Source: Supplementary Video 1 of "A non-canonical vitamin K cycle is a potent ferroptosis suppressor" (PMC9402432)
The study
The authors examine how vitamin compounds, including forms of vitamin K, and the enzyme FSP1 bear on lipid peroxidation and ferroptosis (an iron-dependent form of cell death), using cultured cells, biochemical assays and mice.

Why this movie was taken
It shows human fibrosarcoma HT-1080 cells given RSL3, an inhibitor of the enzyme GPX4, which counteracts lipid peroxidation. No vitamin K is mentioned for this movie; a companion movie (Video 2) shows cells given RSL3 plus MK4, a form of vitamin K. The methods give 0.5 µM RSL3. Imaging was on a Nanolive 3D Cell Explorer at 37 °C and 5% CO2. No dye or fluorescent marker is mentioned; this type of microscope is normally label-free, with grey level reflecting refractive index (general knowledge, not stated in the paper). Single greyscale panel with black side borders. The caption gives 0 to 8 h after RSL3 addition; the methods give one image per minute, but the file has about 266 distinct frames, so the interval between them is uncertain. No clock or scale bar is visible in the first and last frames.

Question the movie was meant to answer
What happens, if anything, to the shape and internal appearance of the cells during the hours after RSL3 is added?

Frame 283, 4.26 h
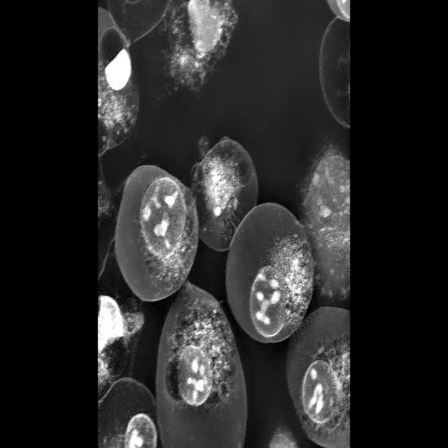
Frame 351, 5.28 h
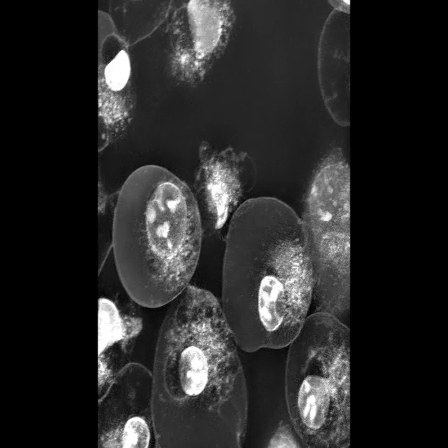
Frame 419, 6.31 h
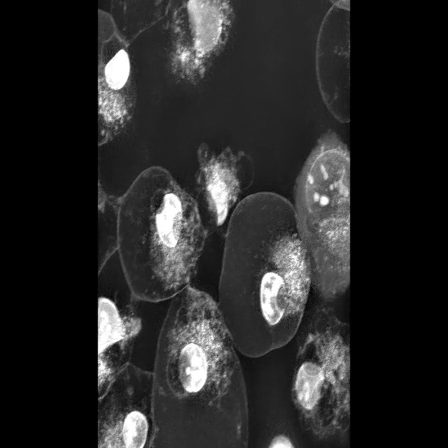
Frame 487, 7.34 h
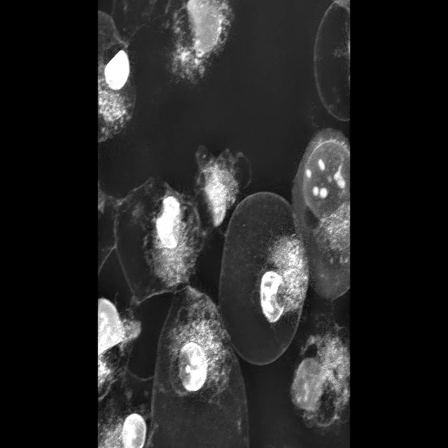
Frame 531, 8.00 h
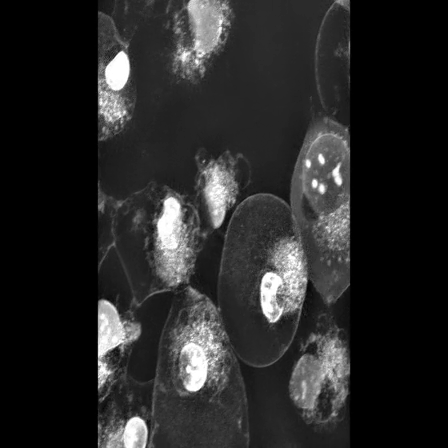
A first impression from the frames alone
A cell with a condensed nucleus and partly emptied cytoplasm stays a taut, sealed-looking oval for more than three hours. The frames show the nucleus shrinking and becoming dense between about 4.3 and 4.8 h as the smooth cytoplasm pales. The cell then keeps a smooth convex outline and a cytoplasm denser than the medium to 8.00 h. The flat neighbour, once emptied, slackens into a polygon. Inference: the membrane may pass ions and small solutes but hold back large molecules, so ferroptotic permeability and final rupture would be separate steps with a long stable state between them. Nanometre-scale pores and NINJ1-dependent rupture are known from other work; nothing here identifies either.

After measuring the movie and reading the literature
Dead cell stays an oval for hours
After RSL3, one of seven scored dying cells, swollen and with a condensed nucleus, stayed a smooth oval slightly denser than the medium for about three and a half hours, but another kept an equally smooth border around contents close to the medium, so the shape does not show a sealed membrane.

The claim that would matter, a membrane that passes ions but holds large molecules, could not be tested: the movie has no permeability dye and no calibrated dry mass. What can be checked is shape, grey level and timing.

The described cell is real. Its nucleus condenses at about frames 286-312. It then remains a convex oval, solidity 0.97-0.99, with cytoplasm at 47-51 grey against 37-38 in open medium to the end, about three and a half hours. The left neighbour drops from 64 to 45 in 18 frames as its own nucleus condenses, reaches medium level, and becomes polygonal.

Of seven dying cells that could be scored in this one field, only the focal cell shows the full combination. One more, lower-centre, keeps residual density but is cut by the frame. The others emptied or collapsed, or, at the upper right, stayed smooth with near-medium contents.

Three corrections follow. Most paling happened during swelling, before nuclear condensation. The later state changes: area grows 11% more, the lower end pales, and the upper cytoplasm becomes grainy with a nearly fixed pattern. And a smooth border does not report retained contents: the upper-right cell's deep interior is at medium level from about frames 230-270, with only a 2-5 grey excess beside its membrane, while its visible arc stays convex to frame 531.

The residual is not a uniform offset, because emptied cells read as medium. But edge halos and a 7-grey reference drift approach the 10-grey excess. Immobile residue, a selective membrane and optical contributions all stay open. I also dropped the idea that dilution decides the ending, since the lower-left cell contradicts it.

In the rescue movie no such cell was seen in sampled frames; no second RSL3-alone movie exists.

The paper uses the movie to show rescue. Fig. 1d shows this field and a corner of this cell at 7 h, uncommented. The nearest work opened, PMC10987646, reports ferroptotic balloons lost by 5 h in wild-type macrophages and kept without NINJ1; PMC8167089 infers nanometre-scale pores and images RSL3-treated HT-1080 cells. What is left is one label-free example of a long-lasting swollen corpse among neighbours that ended differently: an ordinary variant of a known process.

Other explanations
(a) Size-selective membrane: small solutes pass, large molecules stay. For: excess plateau over 3 h in 2 of 7 cells, slow enlargement, published few-nanometre pores and NINJ1-dependent release. Against: outline is not diagnostic (UR); static grain; no permeability probe. About 30%. (b) Optical or display effect (halo, missing cone, membrane above and below). For: edge halo and 7-grey reference drift. Against: emptied cells read medium in the same frames. About 20-25% as main cause. (c) Mechanics: B pulled into a polygon by contacts and strands rather than only by rupture. For: B's corners lie on contacts. Not tested. About 50% as a contributor to B's shape; compatible with all the above.

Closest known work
Nearest: PMC10987646 (passages opened): ferroptotic macrophages balloon; wild type lose the balloon by 5 h while Ninj1-/- keep it; NINJ1 loss delays PI uptake and 3 kDa dextran release. Same: ballooned corpses that persist, with swelling separable from rupture. Differs: mouse macrophages, dyes, persistence shown in the knockout. PMC8167089 (passages opened): RSL3 in NIH-3T3 and HT-1080, rounding and calcium rise before breakdown, pores about 2.5 nm radius estimated from PEG protection. Same cell line and drug; no long-lived corpse in passages read. PMC10657445 (passages opened): swelling triggers NINJ1 oligomerization; PEG4000 delays permeabilization. PMC12727941 (passages opened): live RSL3 HT-1080 with nuclear and plasma membrane rupture times; no persistent oval in passages read. PMC9754625 and PMC9008715 (not opened; abstracts): glycine blocks NINJ1 clustering; 'ballooning' as a ferroptosis trait. Left as new: only a label-free example, 1 whole cell, of a long-lasting swollen corpse beside neighbours that emptied or collapsed, in HT-1080 cells.

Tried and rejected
Dilution as predictor of the branch: contradicted by LL. Uniform reconstruction offset: rejected, emptied cells read medium. Repeated or spliced frames: no near-identical consecutive frames. Saturation: about 1% of pixels or less, in nuclei rather than smooth cytoplasm. Mass conservation: inconclusive. First contour tracer failed, replaced (poor near neighbours at f230). First UR trace locked onto internal debris and was discarded; redone row by row. The patch for the compact cell lies outside it or over the focal cell after collapse, and D's patch catches remains, so their late values are not used. Nuclear area segmentation was not completed: shrinkage is by eye, condensation by grey value.

